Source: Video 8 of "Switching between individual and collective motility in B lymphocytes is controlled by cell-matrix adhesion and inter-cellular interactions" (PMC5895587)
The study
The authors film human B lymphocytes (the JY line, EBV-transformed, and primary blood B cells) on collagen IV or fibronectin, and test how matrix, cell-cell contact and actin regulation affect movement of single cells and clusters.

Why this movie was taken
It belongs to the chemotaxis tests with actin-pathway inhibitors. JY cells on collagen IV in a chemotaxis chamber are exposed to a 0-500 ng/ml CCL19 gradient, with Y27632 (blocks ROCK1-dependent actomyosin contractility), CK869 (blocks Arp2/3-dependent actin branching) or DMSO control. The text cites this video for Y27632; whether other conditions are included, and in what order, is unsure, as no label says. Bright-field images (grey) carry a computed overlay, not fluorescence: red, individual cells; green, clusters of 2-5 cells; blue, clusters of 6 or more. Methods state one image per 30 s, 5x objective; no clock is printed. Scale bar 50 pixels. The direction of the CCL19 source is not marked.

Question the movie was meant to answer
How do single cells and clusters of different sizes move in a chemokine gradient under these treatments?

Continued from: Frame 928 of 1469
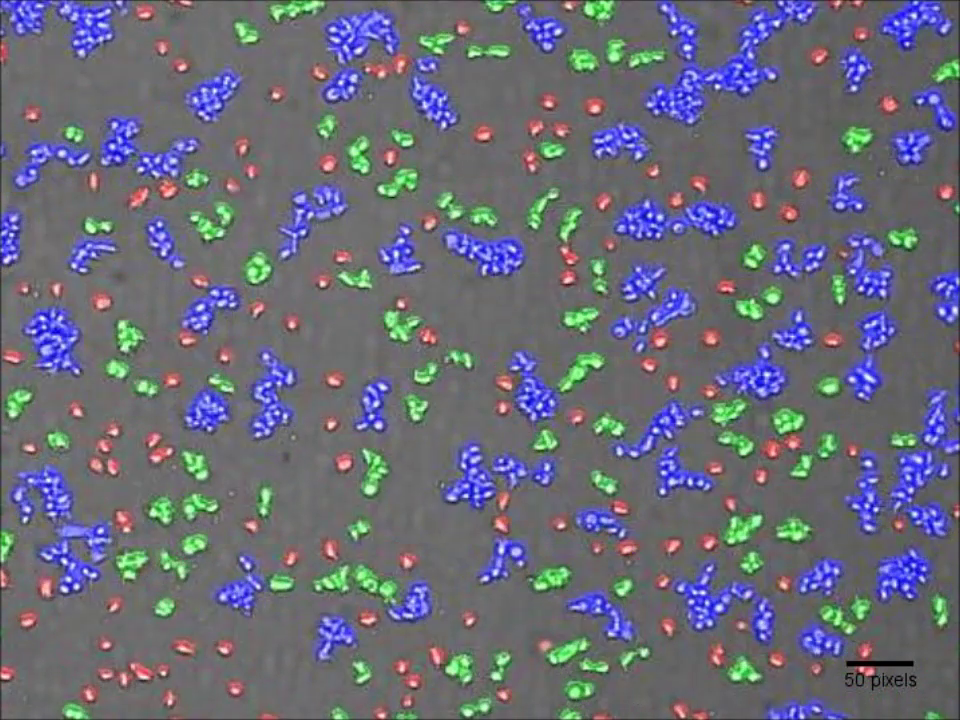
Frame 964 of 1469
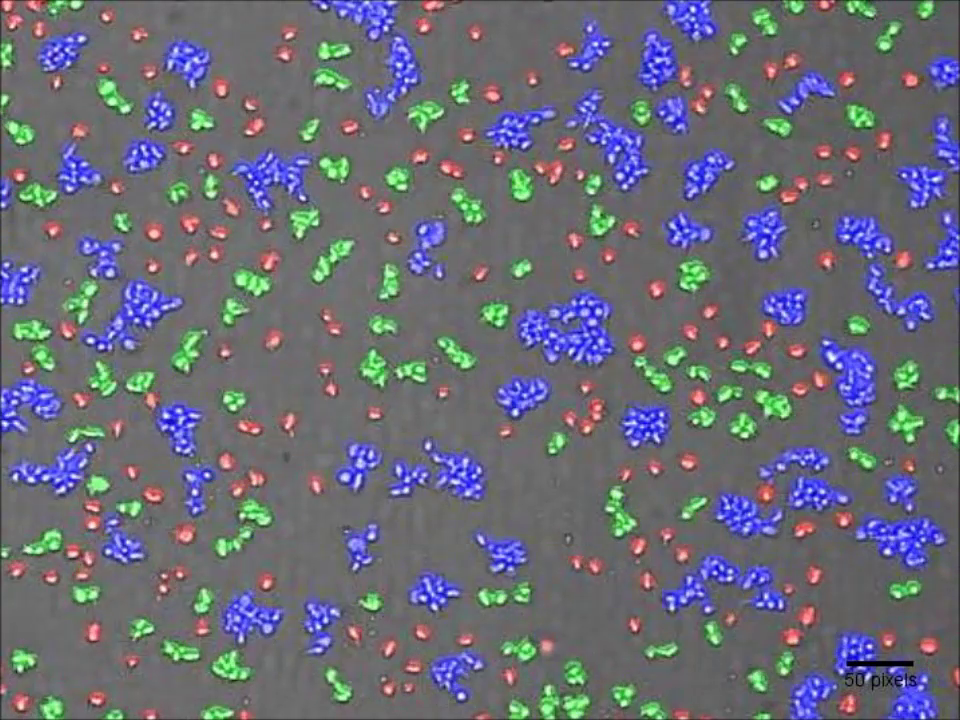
With ROCK still inhibited, the B cells remodel their clusters faster than the clusters migrate. Toward one side, groups join into a long chain lying across the gradient, which within minutes gives way to two separate masses that look more compact. Cells spread along such a line should sense similar CCL19 levels, so no end leads, and sideways crawling probably pulls weak contacts apart.

Just down-gradient, a slow cluster appears to be drawn into a ragged diagonal chain. A compact body then emerges there and creeps a little under one diameter up-gradient, still rounded. This weakens my idea that packed cells spend their grip on each other, because compaction does not prevent directed movement.

Midfield, neighbouring clusters probably fuse into a broad aggregate enclosing a gap, with little net advance. Nearer the CCL19 side, a large elongated aggregate forms briefly and then separates. The size classes stay broadly similar, again favouring reversible contacts over steady growth. Identities remain tentative.

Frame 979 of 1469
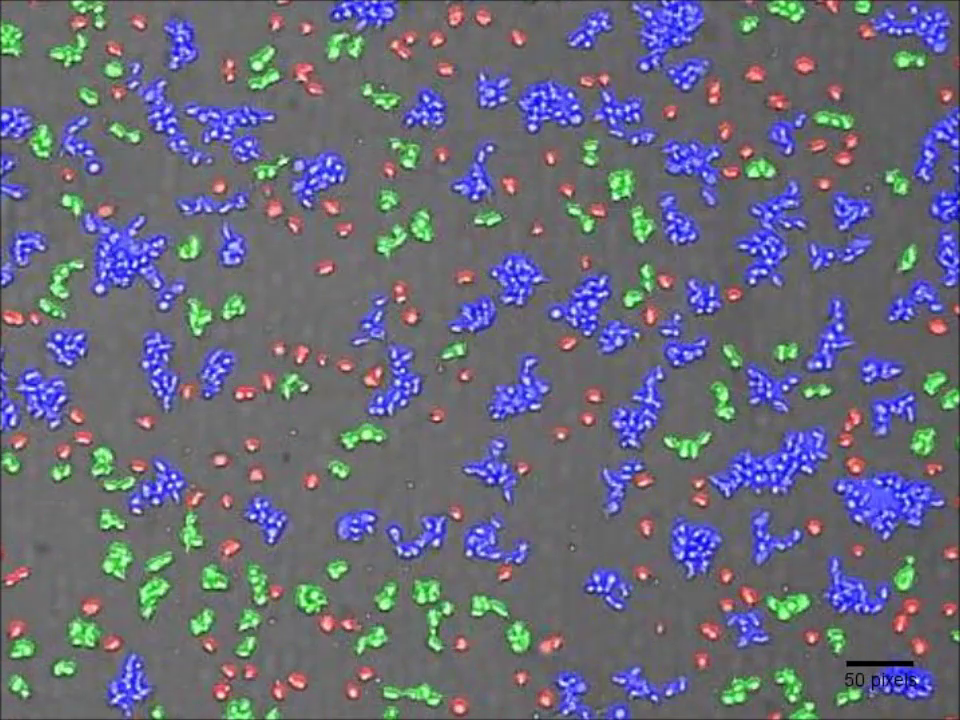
With ROCK still inhibited, large aggregates keep forming and breaking while the mass creeps toward CCL19. Toward one side, two neighbouring clusters touch through a thin bridge, separate, then fuse into one long aggregate after a joint advance of under one diameter. They do so while lying side by side, so fusion does not require one to catch another from behind. Beside them, a large cluster probably absorbs smaller ones and spreads broadly at the end. By contrast, the midfield aggregate first closes its gap, then splits into several groups, so packing tightly does not make contacts permanent.

On the opposite side, a compact cluster climbs steadily by nearly one diameter and then sprouts radiating arms. Arms pointing several ways suggest that cells protrude independently, perhaps through Arp2/3, so net drift would reflect only a modest bias among competing pulls; some arms may instead be newly attached cells.

Large clusters are similar or slightly more numerous, while singles and small groups seem somewhat fewer. This could mean recruitment, but traffic through the field could do the same.

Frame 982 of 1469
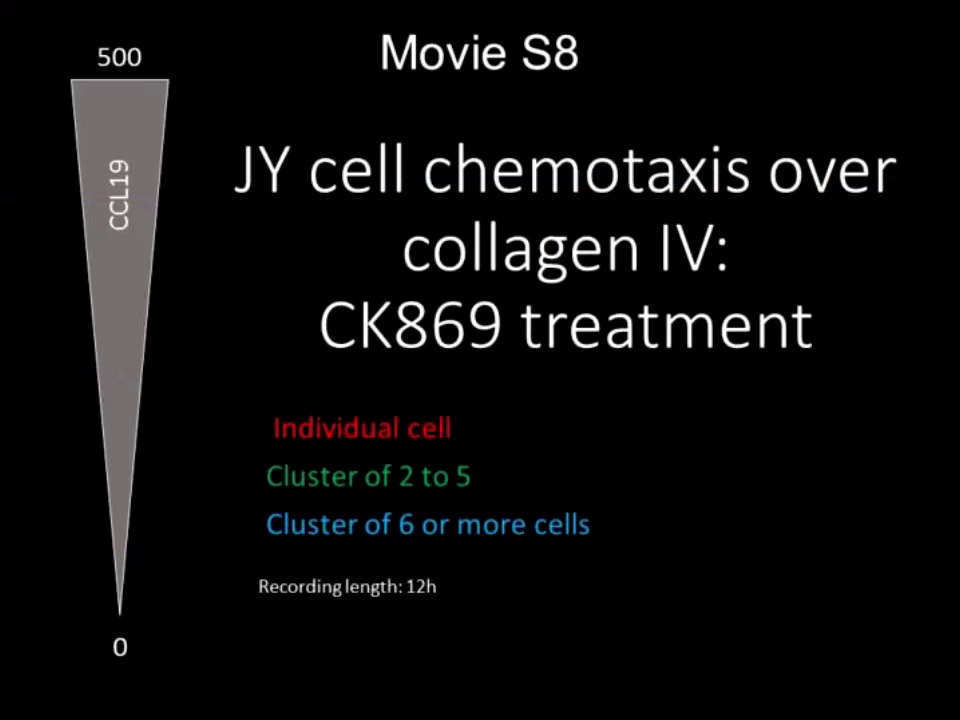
The Y27632 recording ends here, and a title card introduces JY cells on collagen IV with CK869 under the same CCL19 gradient, so there is no cell behaviour to read. The ROCK-inhibited cells end with large clusters through most of the field, while groups of 2-5 are especially common along part of the low-CCL19 edge. Either entering cells merge as they climb, or larger groups travel farther up-gradient; the faster drift of clusters seen so far makes the second a real contributor, without excluding the first.

CK869 tests the push I attributed to Arp2/3. If branched actin drives the fronts, arms and crawling within clusters, all three should weaken. Lymphocytes can also protrude with formin-built filaments or contractile blebs, so movement may persist with less spreading or poorer steering. Weaker cell-cell contacts are possible too. The block may also be partial, because CK869 does not inhibit Arp2/3 complexes built with the Arp3B isoform (PMC11316031), and which isoforms JY cells use is not shown here.

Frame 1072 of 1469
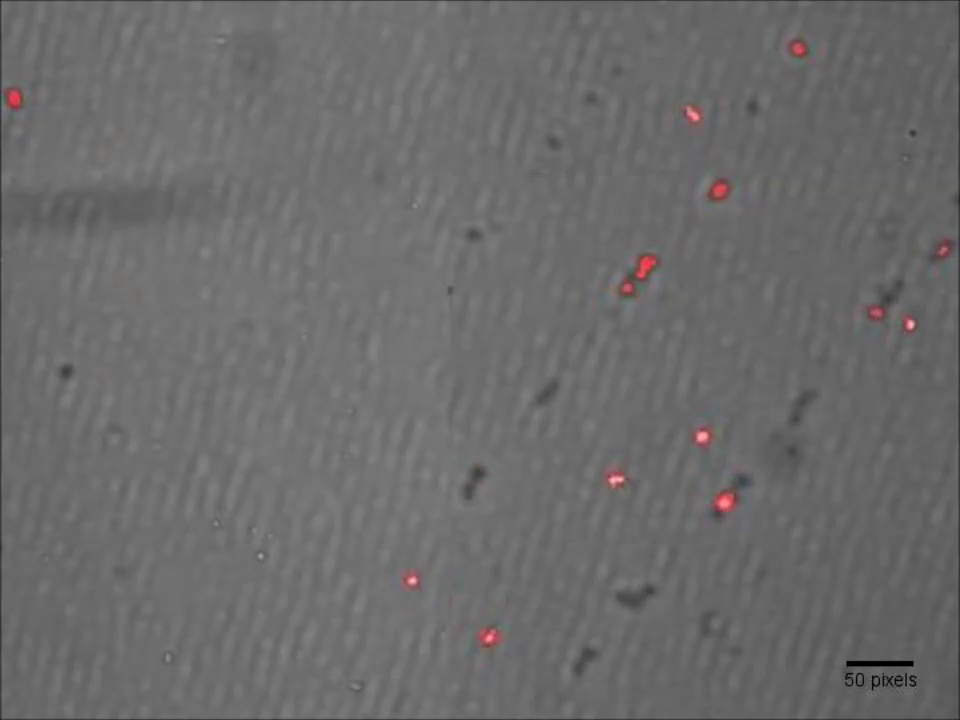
Under CK869 the JY cells open their recording far sparser than in either earlier segment: fourteen objects are scored as singles, against more than fifty at both other openings, and no group of either size is marked. Because this is the opening view, the difference is already present before any movement could be filmed. Lighter seeding or slower entry before filming could cause it, as could poor grip on collagen IV if the drug was already acting. At this density few collisions are expected anyway, so the missing clusters do not yet show a loss of cell-cell adhesion.

Most marked cells are round or short ovals without visible long protrusions. That does not establish weak spreading, since their outlines are no smaller than those of untreated cells and the ROCK-inhibited cells also looked round early on. The singles lie mainly in one lateral half of the field, with no crowding at the low-CCL19 edge.

Several dark, lobed bodies go unscored, and some scored ones look just as dark. They may be out-of-focus cells, small groups or debris, so the number of living cells is uncertain. One view cannot show movement.

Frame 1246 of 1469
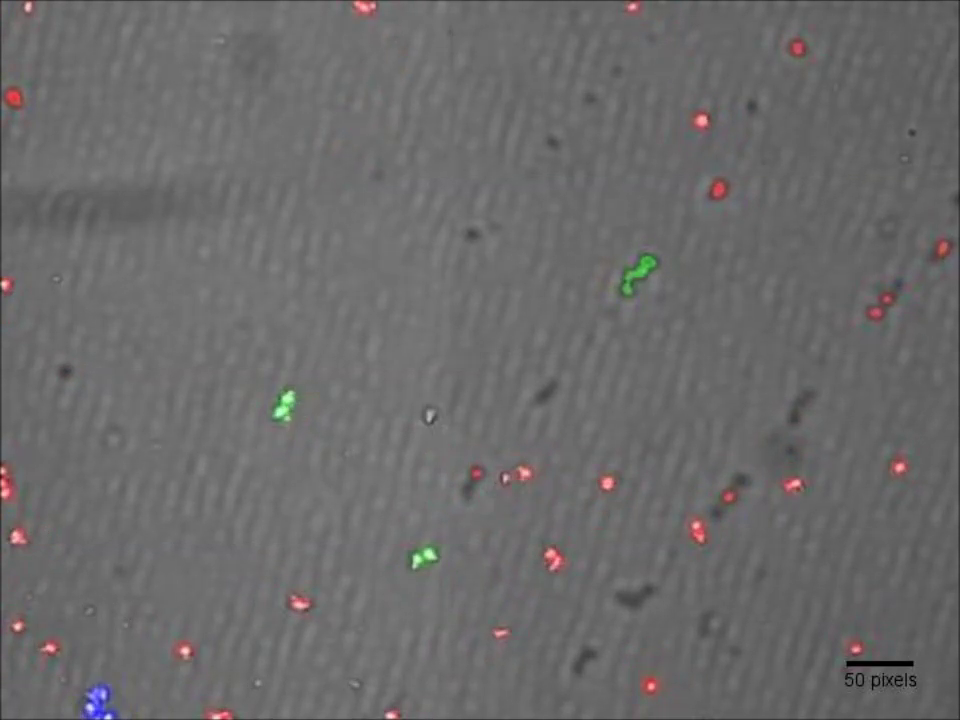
Under CK869 the JY cells still crawl, but the singles have lost their bias toward CCL19. Low density lets many be followed: in steps of about 5 min they move nearly as far as early untreated singles, roughly half a cell diameter, yet their up- and down-gradient steps cancel, whereas untreated singles drifted clearly upward. Branched actin may therefore be needed for steering lone cells more than for moving them. A weaker gradient in this chamber would look the same.

Groups behave differently. One small group can be followed tentatively up-gradient for about six of its own diameters late in the interval. Movement without full Arp2/3 activity could rely on formin-built filaments or myosin-driven blebs; incomplete inhibition is also possible.

Bright living cells roughly triple over about 5 h, appearing mainly toward the low-CCL19 edge and one adjoining side. Only one cluster of six or more is present, at the low-CCL19 edge, against about thirty at the matching stage with Y27632. Unsteered cells should enter slowly, although the sparser start alone would also reduce clustering.

About half of the fourteen objects first scored as singles never move and are probably debris or dead cells; one stationary chain merely changes class, so it is not new clustering.

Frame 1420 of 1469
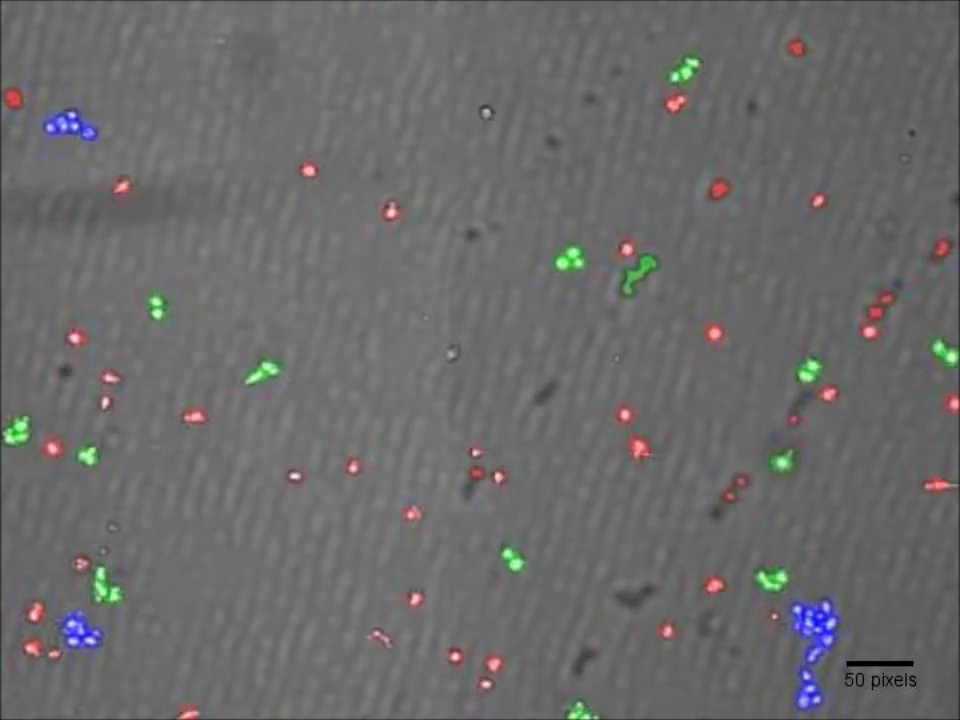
Under CK869 at least two B-cell groups climb the CCL19 gradient a long way, while singles still show no clear net advance. A midfield group forms where smaller groups meet and rises roughly eight of its own diameters in about 3 h, slowing and then stalling beside an inert chain. It is scored as six or more for much of this climb, well before reaching the chain, and ends as about three cells, so it probably loses members. A second group of about half a dozen cells goes farther. From near the low-CCL19 edge it climbs about twelve diameters in little more than 2 h, pausing and swerving sideways midway, and probably takes up another cell before nearing the CCL19 edge. Directed group movement thus survives this Arp2/3 inhibition, perhaps through formin-built filaments, myosin or incomplete block, and cell contacts may help steering that singles lack.

Not every cluster climbs. The largest enters at the low-CCL19 edge, rises two to three diameters, then stalls and fuses with a group behind it; another near that edge makes little net progress. Groups of 2-5 rise from two to about thirteen, excluding the inert chain, but only three clusters of six or more are present, against about fifty at this stage with Y27632. Sparser cells could explain that gap.

A few cells carry thin spikes, tails or branching arms, which weakens my expectation that protrusions would shrink; some may be retraction fibres.

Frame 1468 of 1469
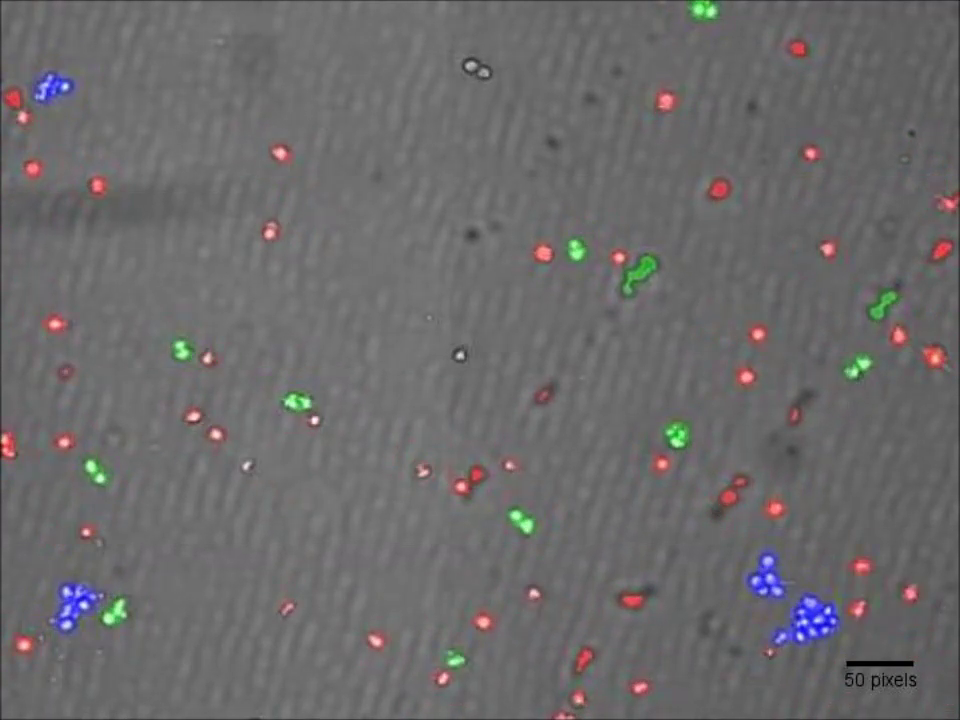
Under CK869, B-cell adhesion stays dynamic to the end of the recording. Near the low-CCL19 edge, the large cluster separates from the group behind it, fuses with it again, stretches and packs tightly. It then parts, and a pair lying just up-gradient apparently joins the departing cells as a new cluster of six or more. Its main body makes almost no net progress, so remodelling does not guarantee migration. Midfield, several singles gather into one compact group late on, while another pair forms and then separates.

Near the CCL19 side, a small group climbs about two to three of its diameters to the edge and lingers, while the single behind it merely wanders. Contacts may help average noisy steering, but one comparison cannot establish this. Another large cluster climbs about one diameter early, then compacts and stalls.

Residual Arp2/3, formins or myosin could sustain these movements. Apparent gains in singles are unreliable, because several stationary dark bodies are now scored as cells. The sparser start still prevents blaming CK869 for fewer large clusters.

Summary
JY B cells crawl on collagen IV and hold neighbours through reversible contacts, so clusters form, travel, split and fuse. Title cards give the order as untreated, Y27632, CK869, with CCL19 highest at the upper edge; times assume each segment spans the 12 h stated. Untreated cells (frames 91-490) started dispersed, drifted up-gradient and filled the field over 12 h, with clusters of six or more reaching only about eleven to eighteen. Under Y27632 the start was almost identical (583). By about 5 h (757) thirty large clusters were present, and one giant cluster had crossed most of the field toward CCL19; it left through that edge at about 7 h. Large clusters rose to about forty (838), then fifty to sixty (868-979) while remodelling continually. Under CK869 the field opened sparse (1072) and filled slowly, with four large clusters marked at the end. Cells still crawled and adhered, and a few groups climbed far. Protrusion, residual contractility and adhesion probably share this work, but no molecule was imaged.

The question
The movie answers in part. Untreated singles, small groups and large clusters all drift toward CCL19, the groups about one and a half times as fast as singles. With ROCK blocked, groups keep that pace but singles drift only about half as fast as untreated ones, so the gap widens. Under CK869, singles move nearly as far per step as untreated cells but with no net up-gradient drift, while two small clusters climb about eight and twelve diameters (1246-1420) and the largest mostly stall. So belonging to a group goes with better guidance, most visibly when the actin machinery is impaired. These are class averages from one field per condition, and CK869 groups are few; unequal starting density also weakens comparison with CK869.

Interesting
First, singles lost guidance under both inhibitors while many groups kept it. Contacts may average noisy steering, or clusters may sense a steeper difference across their width. Confidence is moderate for the difference under Y27632, lower for CK869, and low for the cause. Tracking singles before and after they join a group, with gradient imaging and LFA-1 blockade, would test this.

Second, large clusters were far commoner late under Y27632 (over fifty) than in this untreated field (about fifteen), despite matching starts. This need not be the drug: another untreated recording of JY cells on collagen IV from the same study (Video 7) also reaches about fifty, in a more crowded field. Replicates with matched density and counted entry are needed.

Third, under CK869, clusters near the low-CCL19 edge fused, packed and parted with little net progress (1342-1468), whereas smaller groups climbed. Remodelling and directed travel may need different actin machinery, or local CCL19 may differ. Confidence is low, as few groups were seen. A dose series with Arp2/3 knockdown and formin inhibition would test this.

